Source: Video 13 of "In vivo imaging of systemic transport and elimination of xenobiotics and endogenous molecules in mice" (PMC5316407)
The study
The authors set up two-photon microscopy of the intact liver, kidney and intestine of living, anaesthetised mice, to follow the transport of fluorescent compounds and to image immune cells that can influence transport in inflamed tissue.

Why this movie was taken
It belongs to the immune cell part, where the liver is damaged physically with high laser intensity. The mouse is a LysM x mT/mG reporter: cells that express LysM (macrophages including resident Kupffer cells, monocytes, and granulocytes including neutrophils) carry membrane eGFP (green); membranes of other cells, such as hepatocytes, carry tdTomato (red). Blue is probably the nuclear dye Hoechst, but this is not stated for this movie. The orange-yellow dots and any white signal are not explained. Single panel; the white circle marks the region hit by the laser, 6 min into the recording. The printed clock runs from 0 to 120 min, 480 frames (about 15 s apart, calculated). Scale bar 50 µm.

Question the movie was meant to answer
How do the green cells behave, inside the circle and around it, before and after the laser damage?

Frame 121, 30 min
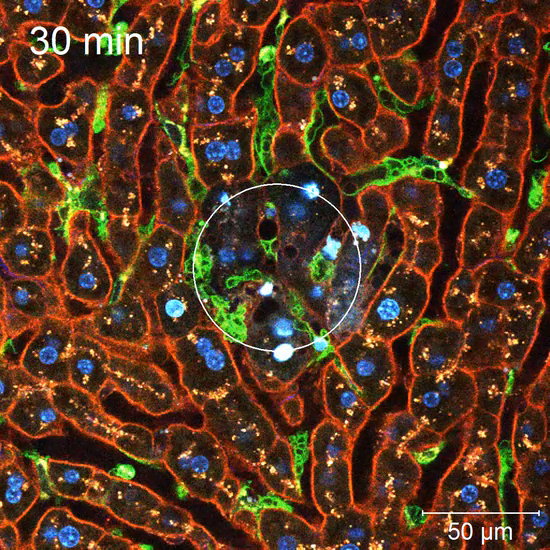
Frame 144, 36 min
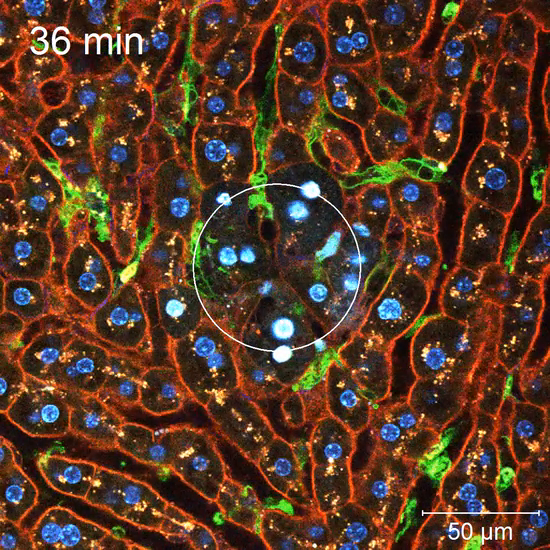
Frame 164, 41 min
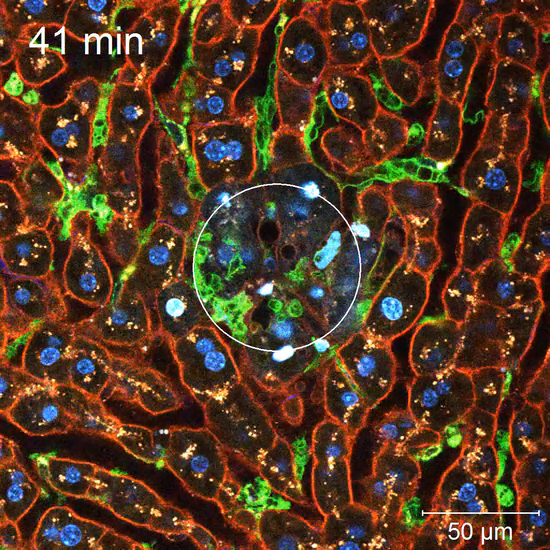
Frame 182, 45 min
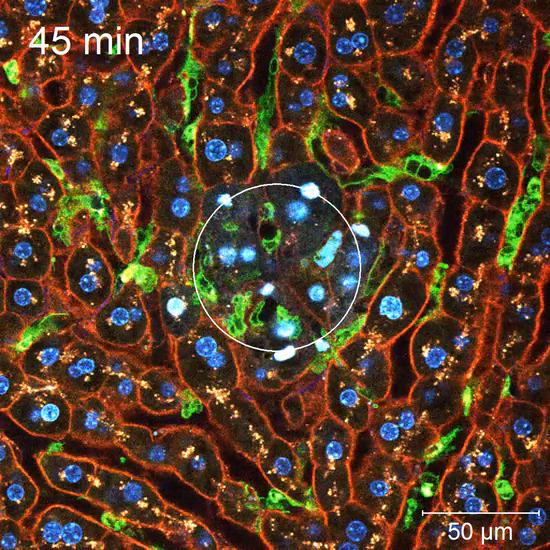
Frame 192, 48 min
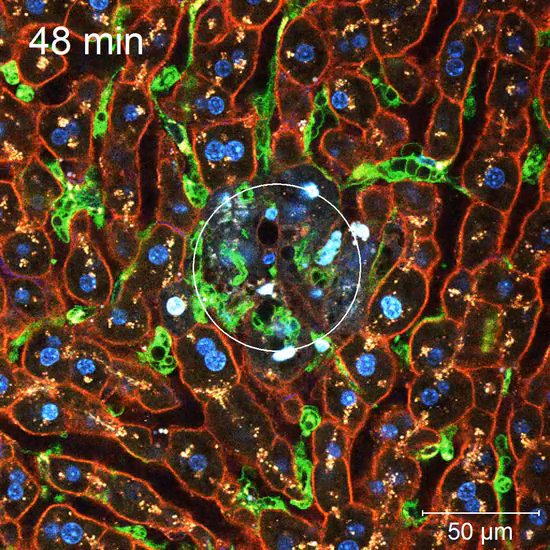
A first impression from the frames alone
One of the first infiltrating LysM-eGFP cells may die at the vacuole and leave a persistent, intensely stained nucleus before the core swarm forms. Frames: an eGFP cell enters the central sinusoid by about 24 min and eGFP sits above the vacuole at 30-41 min. A small stained nucleus with an eGFP cap is visible there at about 41-44 min. It brightens between 48 and 61 min while the eGFP around it becomes hard to see, and it stays compact and fixed to 120 min. Dense occupation of the core starts afterwards (about 62-70 min). Established: in other tissues, death of a pioneer neutrophil can precede and amplify swarming. Inference: this may be such a death in liver. The earlier flank aggregates (28-41 min) show it cannot be the only trigger, and the nucleus could belong to a dying endothelial cell that eGFP cells merely covered.

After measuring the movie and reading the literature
A stained nucleus that attracts no swarm
In a laser-burned mouse liver, one nucleus under a green immune-cell cap takes up more and more DNA dye and stays put for over an hour, but whose nucleus it is cannot be told, a dozen others nearby light up too, and incoming cells gather elsewhere first.

No death dye, cell marker, z-stack or perturbation exists for this burn, so the owner of the nucleus, its death and any causal role are untested. The colour test meant to identify a resident cell failed its control.

What is seen: after the laser burn the central sinusoid closes around a dark vacuole, and one nucleus above it becomes among the brightest objects in the lesion. It appears under an eGFP cap at 29-31 min, is clear by 41-45 min, saturates by 48 min and hardly moves to the end. Thirty-three unlesioned nuclei stay flat meanwhile, so this is not display gain. Part of the early rise is focus, because the nucleus and its neighbour flicker in opposition. The vanishing cap is partly white saturation.

The owner stays open. A newcomer arrives at 21-24 min, but a yellow-green strip already lies there from about 8.5 min. The two merge, and one optical plane does not show which keeps the nucleus. The strip's yellow colour suggested a resident cell, yet thin fragments after the burn are often as yellow, and little eGFP lay at the exact spot before the burn. A newcomer, an endothelial cell or a resident cell all remain possible.

It is one of 13 nuclei in or near the circle that brighten after the burn; two more were already bright. Five brighten within about 2 min, others late. These include hepatocyte-like nuclei. A second nucleus just below the vacuole brightens at a similar time with no continuous green rim.

The swarm does not follow it. eGFP covers 10% of the rim by 27 min and 10% of the core by 30 min, before the nucleus is steadily bright. In the first 10 min after it appears, nearby density is 0.6-1.1 times that of equal-radius sites, depending on ring size; in the next 10 min it is 0.3-0.4 times. Of the 13 nuclei, 3 have above-average density 10-20 min after onset, and this one does not. One object outside the circle does gain cells, so the measure can detect gathering, although its comparison sites are mostly healthy tissue. Single cells were not tracked.

The paper reports only swarming and lingering neutrophils; Figs 3 and 10 and the legends add nothing on this burn. Burned liver is known to show dead cells within minutes and neutrophils entering from the edge; pioneer chromatin release is known in zebrafish. What is left as new is one nucleus followed in time, without gathering around it.

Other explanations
1. Newcomer LysM cell lodges at the vacuole and dies without seeding the swarm: ~35% (part of the claim above). Seen for: it merges with the strip at frames 90-104 and a rounded green body is left at frames 106-116 with the nucleus emerging inside; cap colour 0.57-0.63 is close to later core cells, 0.51. Against: strip already there; cells not separable in one plane; dye is membrane-permeant.
2. Endothelial or other cell covered by eGFP cells, or engulfed: ~30%. For: second nucleus below lacks a steady green rim; dim blue crescent on the right wall at frames 27-51. Against: N1 is under a green cap from its first clear frames.
3. Resident LysM cell: ~28%. For: strip from frame 34. Against: colour control failed; little pre-burn eGFP at the spot.
4. N1's death seeds or amplifies the swarm: ~3%. For: dense core comes later. Against: rim and core filling precede it; density 0.3-0.4x at 10-20 min.
5. Focus or display artefact only: ~4%. For: flicker and focus steps. Against: sustained rise while 33 unlesioned nuclei stay flat.

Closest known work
Nearest for this tissue: PMC8298444 (opened in passages), mouse liver; it summarises earlier work: a focal burn gives PI-positive dead cells within minutes, collapsed microvessels, neutrophils gathering at the edge in 30-60 min, then entering. Same tissue and order; left over here is one nucleus followed in time, n = 1.
Nearest for the idea: PMC8298094 (opened in passages), zebrafish; swarms start around one pioneer that excludes PI beforehand and releases chromatin; it cites mouse work (Lammermann 2013, Ng 2011, Uderhardt 2019; not opened) linking pioneer death to swarm onset. Differs: no swarm centres on N1.
PMC7372224 (opened in passages), zebrafish; pioneers signal on contact with necrotic tissue; dying neutrophils take up PI ~20-60 min after wounding. Differs: fish, death dye.

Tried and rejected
Red/green ratio as identity marker: failed its control and withdrawn as evidence for a resident cell. Depth matching for N1 before 24 min: best matches before frame 117 are mostly frames 104-116, so earlier absence at matched depth cannot be claimed. Blue crescent at frames 27-51: nucleus or debris, unresolved. First occupancy analysis and the outside mask in a check used a wrong circle centre; redone in checks. No duplicate frames; drift after the burn under 0.5 px, ~7 px shift at the burn. The earlier count of fifteen is narrowed to 13, because 2 objects were bright before the burn. The 13 include hepatocyte-like nuclei and some just outside the circle, so they are not 13 immune cells.

